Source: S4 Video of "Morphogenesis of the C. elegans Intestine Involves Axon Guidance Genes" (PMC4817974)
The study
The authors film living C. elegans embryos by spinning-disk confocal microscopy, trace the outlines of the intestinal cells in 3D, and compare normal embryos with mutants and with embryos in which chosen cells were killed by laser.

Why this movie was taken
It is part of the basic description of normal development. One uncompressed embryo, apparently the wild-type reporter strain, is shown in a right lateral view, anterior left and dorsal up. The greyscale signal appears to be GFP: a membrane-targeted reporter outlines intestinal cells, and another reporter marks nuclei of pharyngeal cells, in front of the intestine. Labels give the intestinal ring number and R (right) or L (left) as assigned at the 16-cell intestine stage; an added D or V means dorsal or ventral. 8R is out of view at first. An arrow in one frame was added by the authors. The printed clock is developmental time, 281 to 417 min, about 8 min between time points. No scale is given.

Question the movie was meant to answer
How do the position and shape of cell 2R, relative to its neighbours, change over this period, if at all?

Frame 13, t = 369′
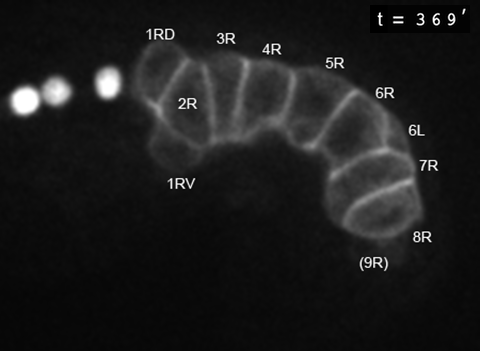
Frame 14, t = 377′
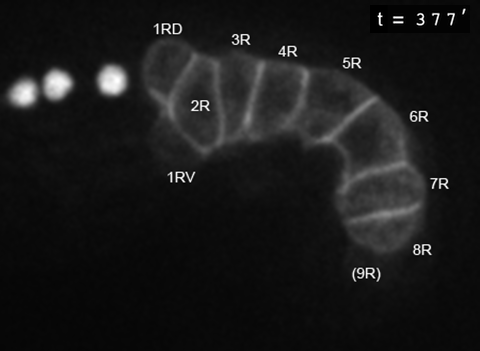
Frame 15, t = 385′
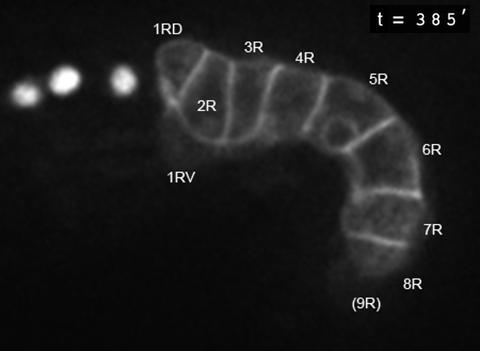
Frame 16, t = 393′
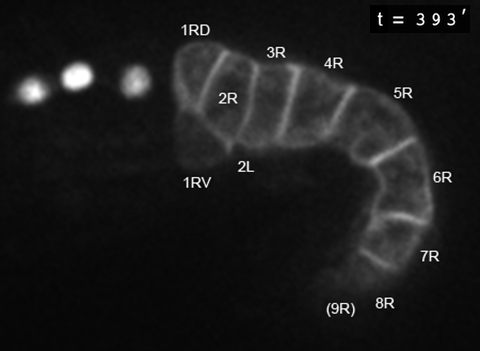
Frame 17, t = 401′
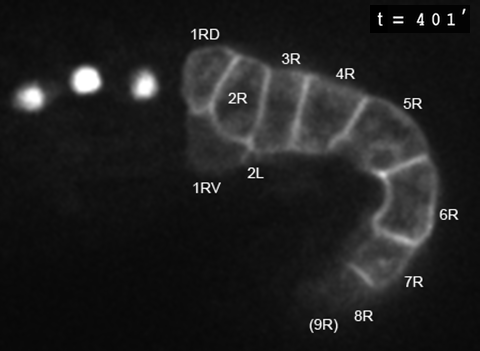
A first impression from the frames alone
A recurring membrane ring inside 5R, possibly a germ cell lobe with an identified host cell. Seen: a ventral bulge of 5R at 369', a faint arc at 377', a closed ring at 385', an open arc at 393', a ring at 401', a blur at 409' and a dome on the 5R/6R border at 417'. No other intestinal cell shows such a ring. Established (PMC9536838): primordial germ cells push lobes into endodermal cells. Inference: the ring is 5R membrane wrapped around a lobe, which would give a named host and an onset near 369-377' on this clock. The reporter cannot show that the contents are foreign, so a vacuole or a fold of 5R or 5L remains possible.

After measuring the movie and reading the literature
Gut cell 5R probably wraps a germ cell lobe
In this one embryo a ring shows inside gut cell 5R in seven time points; it is very probably a bulge of a germ cell pushed into 5R, which the same paper pictures in a second colour and describes as the int5 cells partly engulfing the germ cells.

The tests that would prove this reading could not be run: no germ cell marker, depth scan or germ cell removal exists for this view of this embryo. What follows separates what is seen from what is matched to other embryos.

Two primordial germ cells sit under the middle of the forming gut. In this movie a ring appears in the ventral end of gut cell 5R in 7 of 7 frames from 369' to 417' in one embryo. Its rim is 1.17-1.44 times brighter than the cytoplasm outside, its interior 0.66-0.90 of it, and its radius 13-17 px. Six of the 7 frames pass fixed limits, and 0 of 4 earlier frames at that spot reach the rim fraction. Against this, 15 of 132 other dark spots pass the same limits, and a second scan also picks labels and cell outlines. So the ring is real, but its being unique to 5R rests on eye.

The germ cell reading comes from the source paper. In Fig 7A, a right-side view of the wild-type strain, a red-lined circle lies in ventral 5R at 337', 353' and 369', touching the cell labelled G. Fig 12A, an unc-6 embryo at 393', looks nearly the same as this movie. Fig 9C, 9F and 11D also show a circle by G in or beside 5R. That is five pictured embryos, one unoperated wild type, all chosen for other purposes. The text says that the int5 cells partially engulf the germ cells. I put the reading at about 88%.

One view goes the other way: Fig 5A, wild type at 337', shows G and no circle in 5R. With Fig 7A this means that the suggested onset at 369-377' is not general, since one embryo has the circle earlier, but also that the time of first sight varies. Plane or embryo could be the reason; neither is tested. Lobe against cell body, and how the lobe forms, are untested too.

Vacuole, left-cell profile and nucleus remain possible at a few per cent each. The dim interior does not exclude a nucleus, and my dark-spot control did not settle it.

The other movies opened cannot test this (0 of 4). Apart from the source, PMC9536838 (opened) describes germ cell lobes taken up and digested by endoderm at these stages. The host cell and the engulfment are already in the source, so nothing is left as new except an outline over seven frames.

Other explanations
None was tested directly in this embryo.
1. Vacuole or endosome of 5R: about 3%. Against: the ventral surface bulges, and similar circles elsewhere carry red membrane beside G. For: S4 alone cannot exclude it.
2. Profile or fold of 5L or 4L: about 4%. Left cells do enter right-side planes (Fig 7A), but under rings 2-4 and GFP-filled. The S4 interior is dimmer than 5R in 7 of 7 frames, only slightly in three.
3. 5R nucleus: about 3%. Against: the position at the bulging edge and the rim. My dark-spot control does not settle this, as 15 of 132 spots also passed the rim limits.
4. Engulfed dying cell: about 1%. S3 shows one in 1/3R at 193'.
5. Focus or display artefact: about 1%. The ring stays with 5R for 7 time points; a change of plane may still explain when it appears.

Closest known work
PMC4817974 (source, opened): nearest. Same host cell, similar stage, with the second membrane colour; the ring in S4 itself is not pointed out.
PMC9536838 (Schwartz 2022, opened): germ cells form lobes that adjacent endoderm cells cannibalize and digest; lobes form after the bean stage and are seen at 1.5-fold and 2-fold. Same process; the passages read do not name 5R. It credits Abdu 2016 and Sulston 1983, not opened.
PMC8339912 (opened): no match for the search words.
Left as new: nothing beyond a seven-frame outline in one embryo.

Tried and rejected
369-377' as general onset: rejected by 1 embryo (Fig 7A, 337'), while Fig 5A at 337' shows no circle. Arc measure as proof of uniqueness: rejected, 15 of 132 other dark spots pass. Ring scan as proof: rejected, fires on labels and cell outlines. My earlier statement that the a check controls show nuclei lack a rim: withdrawn, those points were not identified nuclei. S1, S2, S6 (surfaces) and S3 (ends 313') cannot test it. Fig 9A as absence control: wrong plane and time.

